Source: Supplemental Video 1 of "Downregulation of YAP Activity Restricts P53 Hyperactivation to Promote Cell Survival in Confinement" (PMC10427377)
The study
The authors build PDMS microfluidic devices with narrow parallel channels, light-pattern collagen onto the channel walls, and follow how human cells behave during prolonged confinement.

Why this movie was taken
It is part of the basic test of the device. Human HT-1080 fibrosarcoma cells (label in frame) are filmed by transmitted light, with no fluorescent marker. Six parallel vertical microchannels run between two larger reservoir channels, above and below. By design, channels are 200 µm long, with about 75% of the length coated with collagen I and the rest of the device treated to resist adhesion. Cells are seeded in the lower reservoir. The paper uses three cross-sections (width × height about 10 × 10, 10 × 3 or 3 × 10 µm); which one is shown is not stated, though these channels look about 10 µm wide. That the channels are photopatterned is inferred from the text. 61 frames, printed clock 00:00 to 20:00 (h:min), so about 20 min apart. Scale bar 50 µm.

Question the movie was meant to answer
How do the cells in the microchannels behave over 20 h, in position, shape, number and condition?

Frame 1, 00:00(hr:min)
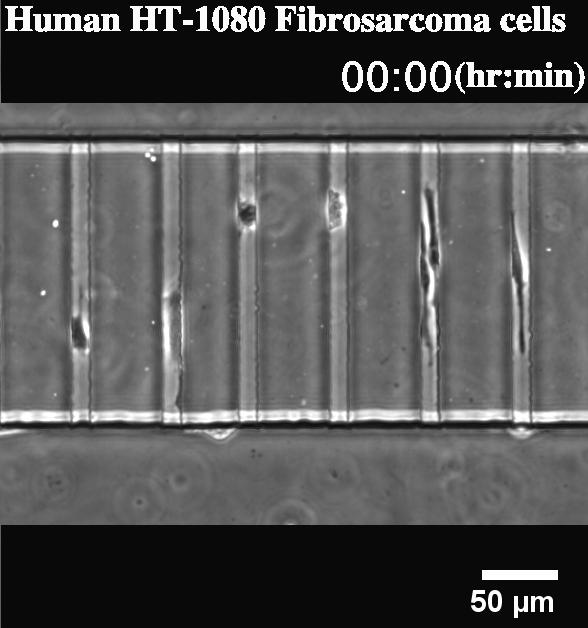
HT-1080 fibrosarcoma cells, a highly motile mesenchymal line, sit in channels about one cell wide that allow travel along a single axis. In other work, such cells grip collagen I through integrins such as α2β1, extend the front by Rac-driven actin polymerization, and retract the rear by Rho/ROCK-driven myosin contraction. Here collagen should cover about three quarters of each channel, with the remainder and the reservoirs resisting adhesion. The coated stretch should therefore act as a track whose ends discourage exit, so the experiment asks whether cells stay, move, divide and survive over 20 h.

All six channels already hold cells, in two broad states. In the two rightmost channels and the second from the left, cells are stretched along the walls into slender spindles, some near 90 µm long, as expected if they adhere and pull along the axis. The fifth channel probably holds two overlapping cells. The first, third and fourth hold compact cells 20–30 µm long that plug the width; the fourth looks granular. These could be weakly spread, contracted, preparing to divide or unhealthy, and one frame cannot decide. A few cells also cling to the lower reservoir wall by the channel mouths. Direction of movement cannot yet be read.

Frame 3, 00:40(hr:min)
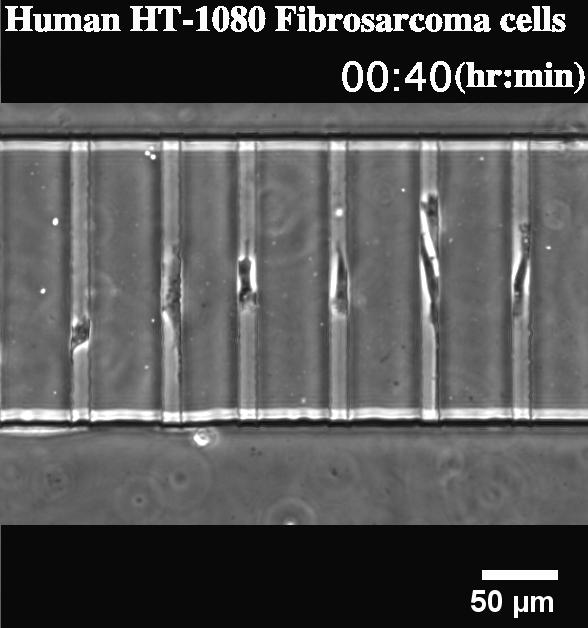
The compact cells prove to be active migrators, which argues against the earlier possibilities that they were unhealthy or about to divide. In the third and fourth channels they leave the upper end and travel about 45–50 µm toward mid-channel, faster in the second 20 minutes, while lengthening into tapered bodies with a broad, granular leading end. That fits actin-driven protrusion, new collagen adhesions and a contracting rear. The fourth cell leaves a small round body behind, possibly a shed rear fragment or debris.

The first-channel cell advances toward the lower mouth, then turns back about 25–30 µm short of it, possibly because it met the uncoated end. The second cell moves toward the upper reservoir, trailing a thin tail. The sixth spindle shortens from roughly 90 to 60 µm, suggesting retraction outpaces protrusion.

Opposite directions across channels argue against simple flow. On the reservoir wall, one cell rounds up and another leaves its position, consistent with weak adhesion there.

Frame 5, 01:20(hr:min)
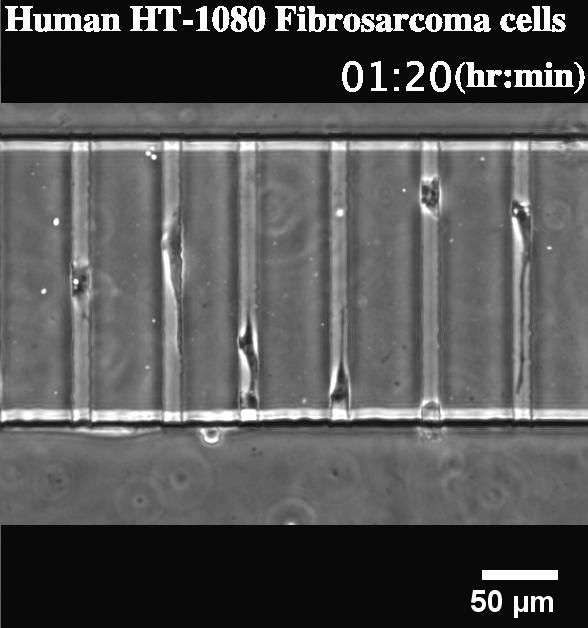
The cells keep migrating quickly along the channels, and the lower end does not stop every one of them. In the third and fourth channels, cells advance their fronts about 60 µm to the lower mouth, roughly 1.5 µm/min, while a stretched body or thin tail follows, as expected if rear release lags behind protrusion.

The fifth channel did hold two cells: they separate, the upper one shortening to a compact plug of about 25 µm while its partner runs down and now rounds across the mouth, partly in the reservoir. Contact repulsion could have driven them apart, but so could simple passing. These arrivals weaken my suggestion that an uncoated end turned the first-channel cell, which continues upward while compact.

The second cell also moves upward. The sixth cell's body rises while it sends a fine process about 50 µm below its former lower end, making it about 125 µm long. Nothing was visible there at 00:40, so it probably re-extended at close to 2 µm/min rather than keeping an old tail, and it now protrudes at both poles.

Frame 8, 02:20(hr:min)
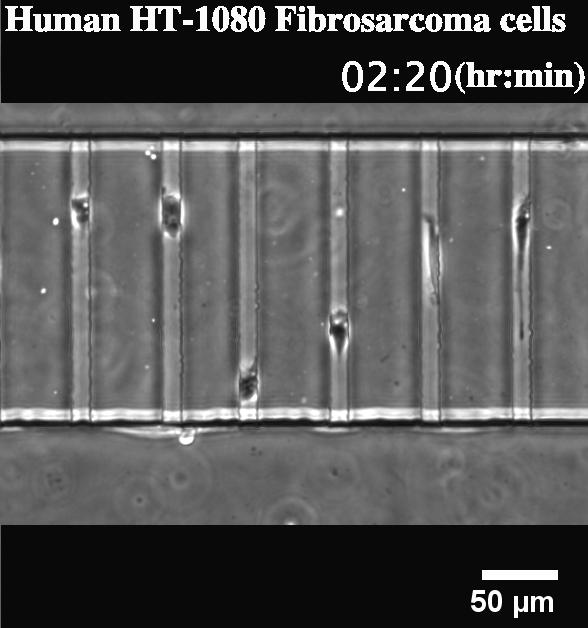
Cells are reversing polarity at the lower channel ends, so those ends act as a partial barrier. The third and fourth cells contract into compact bodies at the mouth, then turn back. The fourth turns first and climbs at about 1.5–2 µm/min in the last 20 minutes with a blunt leading end and a tapered rear, so its old front is now its tail. Probably protrusion stalls where collagen or confinement ends, and actin and myosin reorganize at opposite poles.

The fifth channel's lower cell instead exits, rounds up, then appears to flatten along the reservoir wall, so passivation there looks incomplete. Its former companion reverses downward, lengthening to about 60 µm.

The second cell pulls in most of its long rear within 20 minutes while its front barely advances, consistent with sudden adhesion release. The first cell rises about 45 µm, still compact. The sixth holds its body near the same position while its tail retracts by roughly 35 µm.

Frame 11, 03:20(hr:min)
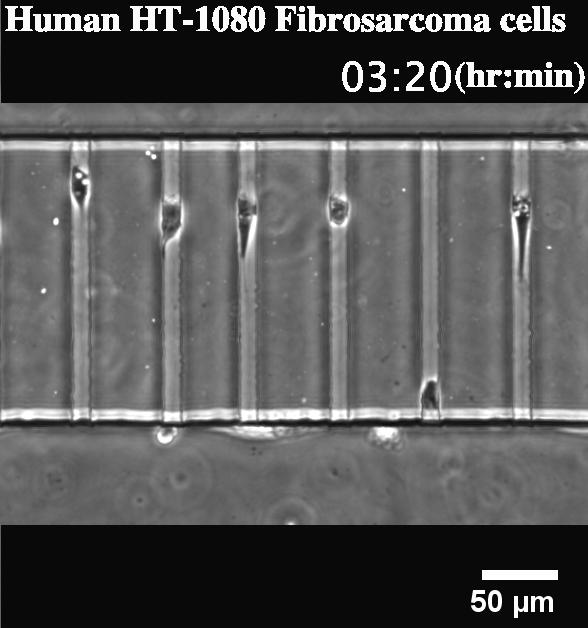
The cells now probably reveal the upper limit of the collagen track. The second, third, fourth and sixth cells all line up with their upper ends about 35 µm below the upper mouth, so protrusion probably stalls where integrins run out of ligand. This fits an uncoated stretch over about the upper fifth of the channel, close to the designed share, with the coating reaching nearly to the lower mouth. The first cell, however, goes about 20–25 µm beyond that level before backing slightly, so the limit is not absolute.

The third cell climbs at about 2 µm/min, changing from a compact plug to a body with a long tapered rear. The fourth slows as it nears the limit, draws in its tail and rounds; it covers or takes up the small round body. The sixth's tail retracts by about 40 µm, while the second extends a short process downward, possibly starting a reversal.

The fifth cell runs down and contracts to about 25 µm at the lower mouth. On the reservoir wall nearby, a flattened cell appears to round up, which could mean detachment, division or damage.

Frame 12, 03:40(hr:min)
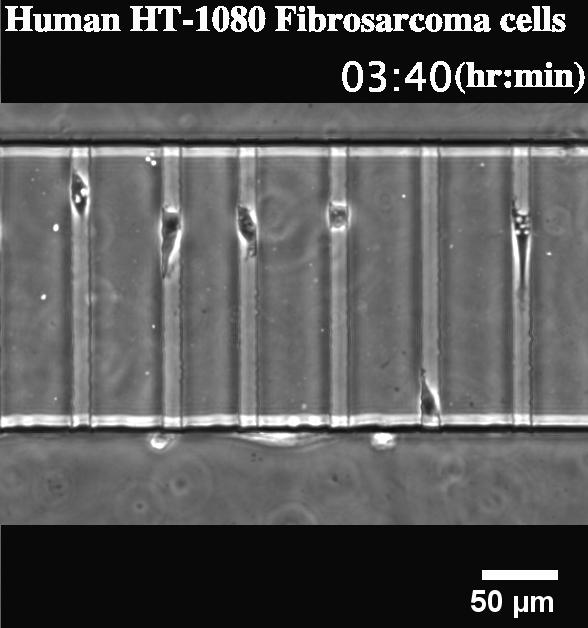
Cells at both ends of the track are starting to turn around, and the turn begins with a process growing from the former rear before the body moves. In the fifth channel, the cell still holds the lower mouth but extends a narrow process about 9 µm upward along one wall. The second cell's thin lower process widens into a wedge and reaches about 8 µm farther down, while its upper edge stays put or slips back slightly, supporting the reversal I suspected. Probably Rac-driven actin assembly is taking over at the new front as contractility shifts to the opposite pole.

Allowing for a small downward drift of the whole field, no cell passes the proposed upper limit. The third cell's smooth tail becomes a shorter, irregular lobe on the opposite wall, either finishing retraction or probing for a new front. The sixth cell's granular body slips down about 7 µm, and the first and fourth barely move.

In the reservoir, the cell near the fifth mouth becomes more compact, with no sign of division, while its neighbour remains flattened.

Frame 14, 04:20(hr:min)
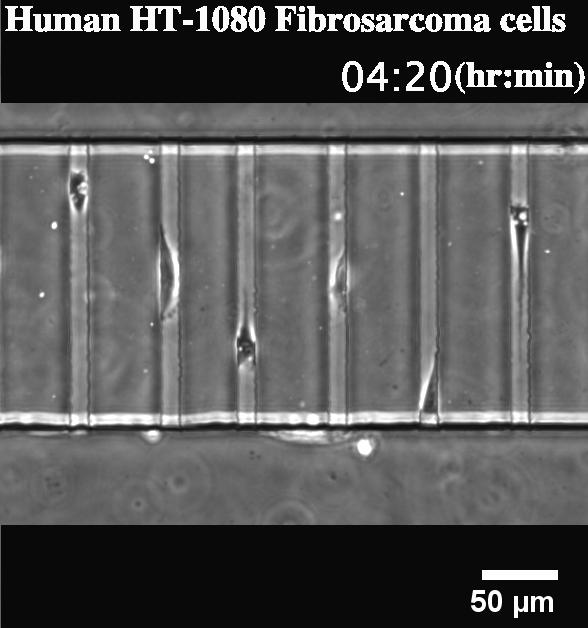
Three cells have completed their turns near the proposed upper limit and are now migrating down, so the track's end reverses migration rather than trapping cells. The third cell's irregular lobe was a new front: within 20 minutes the body follows it, travelling about 80 µm over the interval at a steady 2 µm/min and developing a tapered rear. The second cell advances its front almost 30 µm while its upper end becomes a thin trailing tail. The fourth changes from a compact plug to an elongated body, then moves down faster. Probably each cell builds adhesions behind a new actin front before contractility frees its old one.

A small round body reappears where the fourth cell had been, favouring covering over uptake, though fresh shedding is possible.

The fifth cell replaces its first process with a longer one on the opposite wall, but this stalls while the base holds the mouth. The first and sixth cells stay near the top. In the reservoir, a cell becomes spherical and shifts slightly off the wall, suggesting weakened adhesion, though mitotic rounding or death remains possible.

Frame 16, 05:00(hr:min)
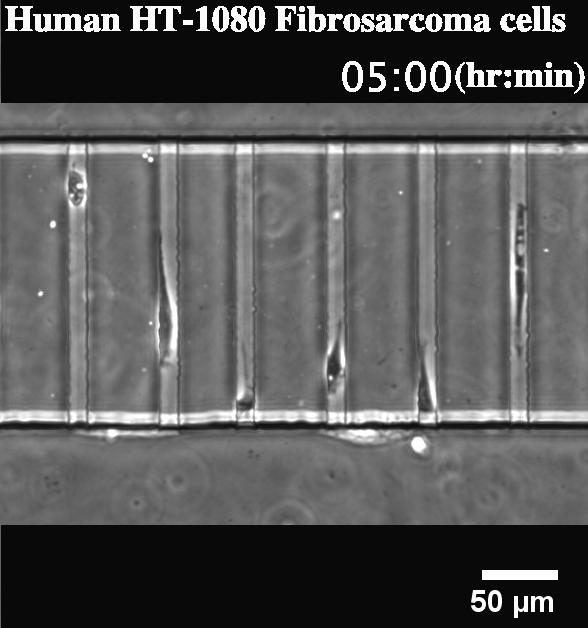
The sixth cell now joins the downward reversals, again without crossing the proposed upper limit. Its compact granular body spreads into a column about 100 µm long as its granules shift into the former tail, while its upper end stays put. Probably actin growth and contractility feed cytoplasm forward before the old front releases.

The second cell advances about 30 µm but its rear barely follows, so it stretches to roughly 85 µm. The fourth travels about 55 µm, slightly faster in the second half. The third reaches the lower mouth and shortens to a plug of about 15 µm, suggesting stalled protrusion with continuing rear retraction, though a partly hidden front is possible. The fifth withdraws its process, then extends another along the opposite wall without moving its base, as if still testing polarity. The first remains compact.

In the reservoir, the spherical cell and its flattened neighbour shift about 35 µm together. The neighbour may be carrying it by attachment; flow alone is less likely. No division is seen.

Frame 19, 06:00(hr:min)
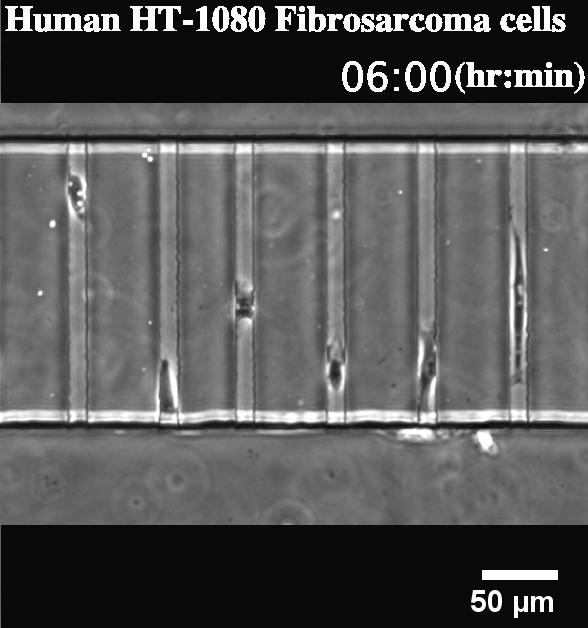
The lower end now acts as a turning point for cell after cell, with polarity switching in tens of minutes. The third cell sends a process back up one wall while its body still sits at the mouth, then climbs about 60 µm as a compact plug, accelerating to nearly 2 µm/min. The fourth arrives, contracts to a short plug and, within the last 20 minutes, advances a blunt new front upward. Neither exits, which supports stalled protrusion followed by actin and myosin swapping poles.

The second cell reaches the mouth and pulls in its tail, shortening from roughly 85 to 35 µm. The fifth finally commits upward: its body shifts about 20 µm toward the earlier process, though its new rear still holds the mouth. The sixth's granules keep moving downward and its old front thins into a tail, consistent with a slow reversal. The first barely moves.

In the reservoir, three cells shift the same way along the wall. Directed crawling is possible, but flow cannot be excluded. The formerly spherical cell becomes irregular, without clear division, and moves away from its neighbour, weakening the towing idea.

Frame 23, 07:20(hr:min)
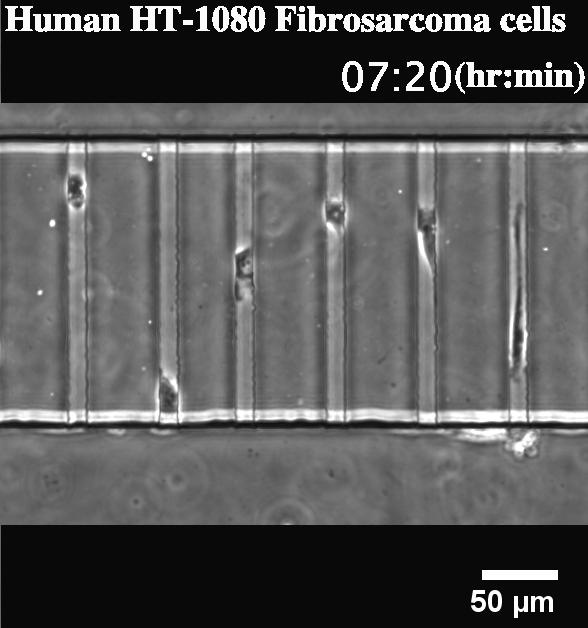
The migrating cells again stop or turn below the proposed upper limit. The third cell rises, reaches it and reverses within about 20–40 minutes, its body then dropping about 25 µm. The fourth climbs about 80 µm in the first 40 minutes, at 2 µm/min, then slows and shortens to a plug over the small round body, as expected if protrusion stalls while the rear keeps retracting. The fifth frees its rear from the lower mouth and only then speeds up to nearly 2 µm/min, so adhesion release was probably limiting it.

The sixth stays over 100 µm long. Its dense body first slips back slightly, then moves about 20 µm down, while a thin lower process ends at nearly the same level throughout; its front is probably held while cytoplasm is pumped forward. The second stays at the lower mouth. The first remains compact across the limit, its upper half beyond it, perhaps lacking traction.

In the reservoir, the irregular cell re-rounds, then becomes lobed as its flattened neighbour catches up. Blebbing or early death are possible; no division is evident.

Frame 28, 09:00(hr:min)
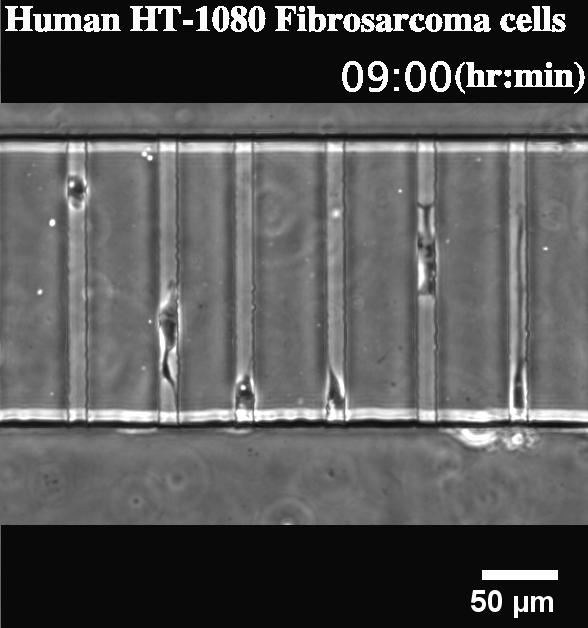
The channel cells keep shuttling between the two ends, and the sixth cell's slow downward reversal is now complete. Its granular body reaches the lower mouth while a very thin tail seems to mark its old position near the upper limit, so rear adhesions probably release much later than the front advances.

The third cell reaches the mouth, shrinks to a plug of about 15 µm, then refills upward, suggesting a new turn. The fourth sends a process down before its body follows for roughly 120 µm at 1–2 µm/min, again leaving the small round body in place, which favours covering over uptake. The second stretches upward to about 75 µm before its rear leaves the mouth, like the fifth earlier. The fifth, stopped near the upper limit, probes down one wall, then advances a broad front while its upper edge still grips both walls.

The first stays compact. In the reservoir, the flattened cell rounds up and its lobed neighbour remains irregular, possibly blebbing; no division is evident.

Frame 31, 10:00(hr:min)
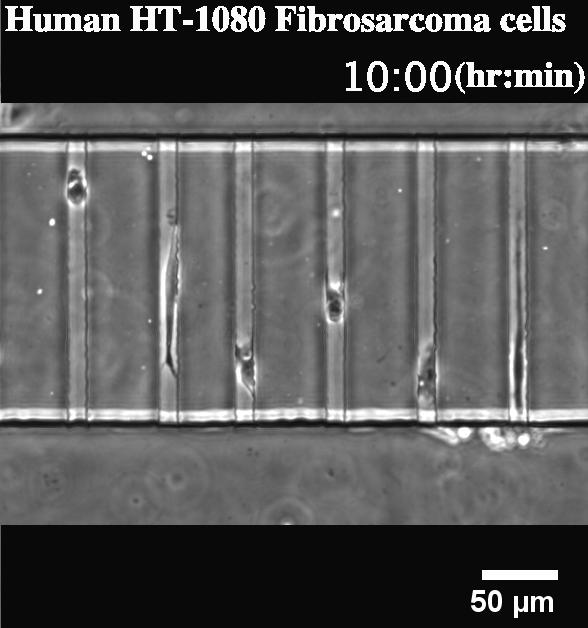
A reservoir cell probably divides. The flattened cell that rounded up becomes a smooth sphere about 25 µm across, persists for at least 20 minutes, then is replaced by two bodies moving apart, one already spreading along the wall. That sequence fits mitotic rounding, cytokinesis and daughter re-spreading, though rearrangement with the lobed neighbour could mimic it.

In the channels, reversals continue. The fourth cell contracts to a plug at the lower mouth, then climbs at 1.5–2 µm/min. The third waits there about 40 minutes, then advances upward roughly 20 µm with a tapered rear.

The fifth cell's front descends steadily while its upper grip thins to a tail, which pulls in about 70 µm within 20 minutes, as expected if adhesions fail together under contractile tension. The second stretches to about 110 µm as its upper front outruns its rear.

The sixth's body shifts upward while its old tail persists, suggesting retained adhesions may guide its return. The first remains compact.

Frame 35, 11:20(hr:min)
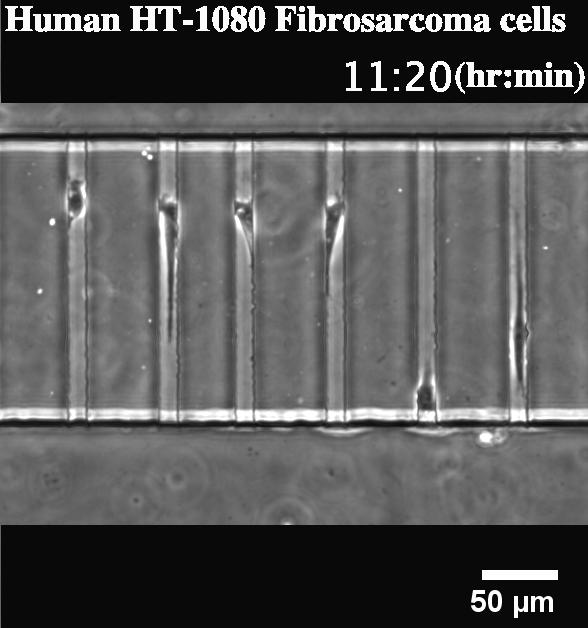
Three cells now line up at the proposed upper limit, strengthening the case for a boundary in adhesive support. The fourth cell climbs at about 2 µm/min, then slows and holds there from 10:40. Over the last 20 minutes it sends a thin process roughly 20 µm down one wall while its upper end stays put, probably starting another reversal. The third arrives later, slowing after its fast start and trailing a wall-hugging tail. The second gathers its granular body at the top, but its rear remains about 95 µm behind, so adhesion release still lags. The first slips down about 10 µm, then stays.

The fifth contracts into a plug at the lower mouth without exiting. The sixth lingers there about an hour before its rear lifts free.

In the reservoir, two flattened cells, possibly the daughters, crawl the same way along the wall at up to about 1 µm/min. The granular, rounded body lags, perhaps dying. Two spreading cells support division, though their lineage is not certain.

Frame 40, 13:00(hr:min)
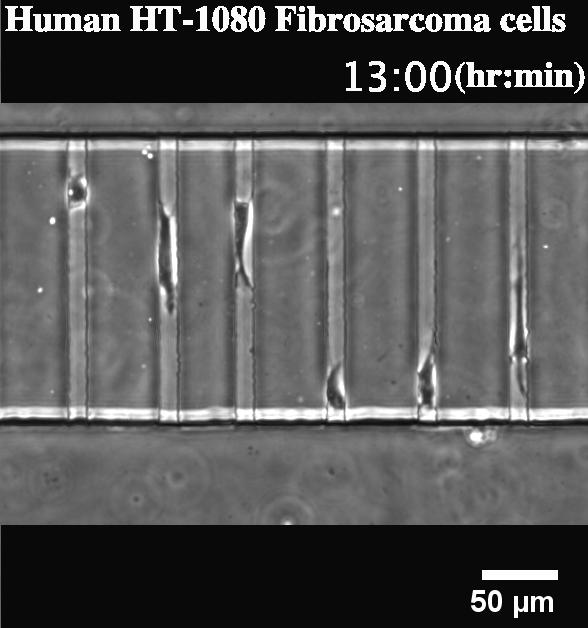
Cells at the proposed upper limit prepare to turn while their upper ends still grip. The third cell first retracts its old tail, then from 12:20 grows a process down the opposite wall until the cell is about 55 µm long, its upper end still holding. The second cell withdraws only part of its long tail, then fills and broadens the remainder into an irregular lower end as its upper end narrows, probably reusing existing adhesions. Neither body has left, so both turns are incomplete.

The fourth cell leaves the small round body behind again, accelerates to nearly 2 µm/min and stops at the lower mouth by 12:40. There the fifth extends a process upward, then largely withdraws it, so polarity has not settled. The sixth alternates between roughly 60 and 130 µm long with little net travel, as if competing fronts pull both ways. The first regains most of its earlier slip and again sits compact across the limit.

In the reservoir, two very flat cells appear farther along the wall, probably still crawling; the rounded one lags, consistent with poor health. No new division is evident.

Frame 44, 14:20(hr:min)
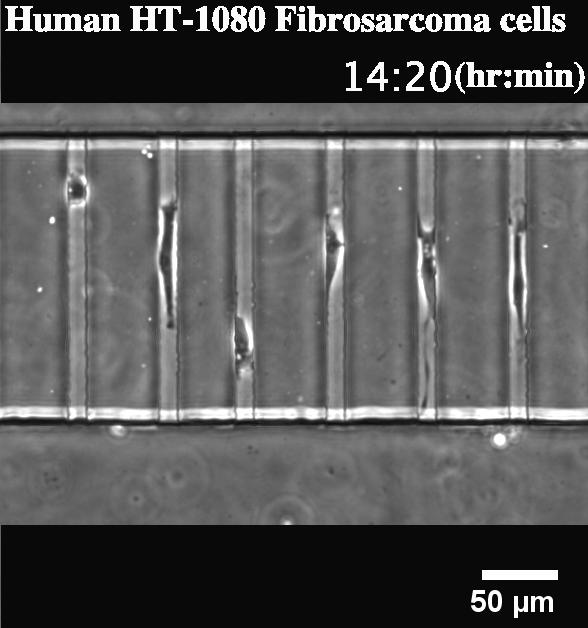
Three cells now migrate up toward the proposed track limit, and none crosses it. The fourth cell sends a thin process about 35 µm up one wall before its body follows at 1.5–2 µm/min, bringing its tip up to the small round body. The fifth finally commits upward, but its front slows over the last 20 minutes while a thin tail still holds the lower mouth, so the cell stretches to about 120 µm. The sixth's upper front reaches the limit at about 13:40 while its rear still holds the lower mouth; the rear then comes away, losing about 35 µm by 14:00 and roughly 10–15 µm more by 14:20. Probably its upper adhesions hold while tension breaks the lower ones together.

The third first shortens its downward process, regrows it, then descends, reaching about 2 µm/min. The second remains stretched with its upper end anchored. The first stays compact.

In the reservoir, the ailing cell becomes a small, bright sphere, consistent with death or detachment; a flattened cell elsewhere along the wall begins to thicken.

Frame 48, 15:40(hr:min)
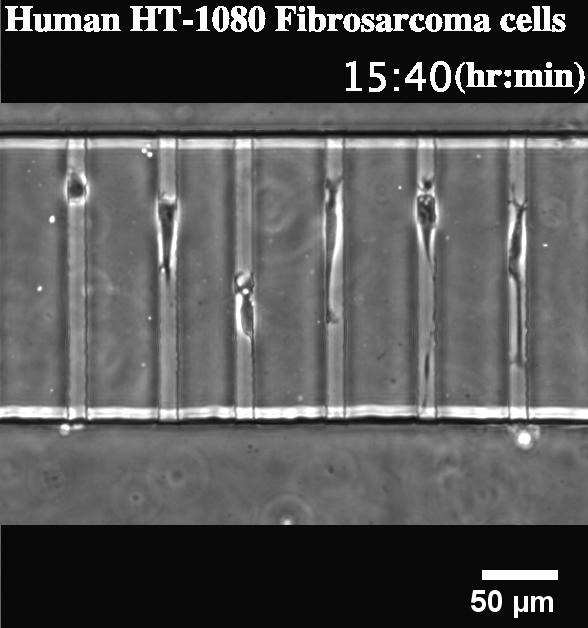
The proposed upper limit looks graded rather than sharp: the second, fourth, fifth and sixth cell bodies gather near it, but small lobes or fine processes of the last three reach about 10 µm farther. Probably traction there supports probing but rarely body transport.

The fifth cell probably loses its rear. Its body moves up, and from 15:00 a gap of at least 35 µm, with no strand visible, separates it from the old tail, which stays near the lower mouth. Its adhesions probably outlasted the membrane bridge, although a tether too thin to see is possible.

The fourth cell holds as a plug for about 40 minutes while a wall-hugging process grows down; in the last 20 minutes its body empties into it, reaching about 90 µm, probably starting a reversal. The second instead withdraws its lower end by about 30 µm, abandoning its turn. The sixth re-extends downward while gripping above. The third reaches the lower mouth, contracts, then climbs at about 1.5–2 µm/min. The first stays compact. In the reservoir, a rounding cell and the bright sphere shift in opposite directions, arguing against uniform flow. No division is evident.

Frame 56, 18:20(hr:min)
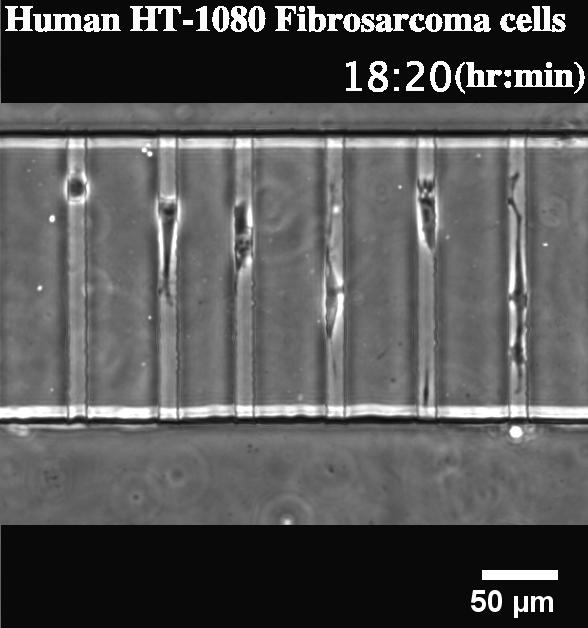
The fifth cell and its cast-off rear now behave independently, which supports a true severing. The cell grows a new process down to about 70 µm from the lower mouth, never meeting the piece, and pulls in about 35 µm of it in the last 20 minutes. The piece does not follow: around 17:00–17:20 its bulk shifts 15–20 µm the other way, toward the lower mouth, leaving a speck behind. Probably residual adhesions or contractility draw it together.

Shuttling continues at full speed. The third cell climbs at nearly 2 µm/min, stalls at the proposed limit, then extends and withdraws a downward process without leaving. The fourth completes its turn, leaves the small round body again, contracts at the lower mouth, then climbs about 40 µm in 20 minutes. The sixth, nearly 140 µm long, moves its granular body up and down while a thin process holds about 15 µm above the limit, suggesting balanced opposing fronts. The second extends its branched lower end about 15 µm but stays anchored; the first remains compact and almost still.

In the reservoir, a flattened cell spreads beside the bright sphere, then disappears from view. The sphere remains, consistent with death. No division is evident.

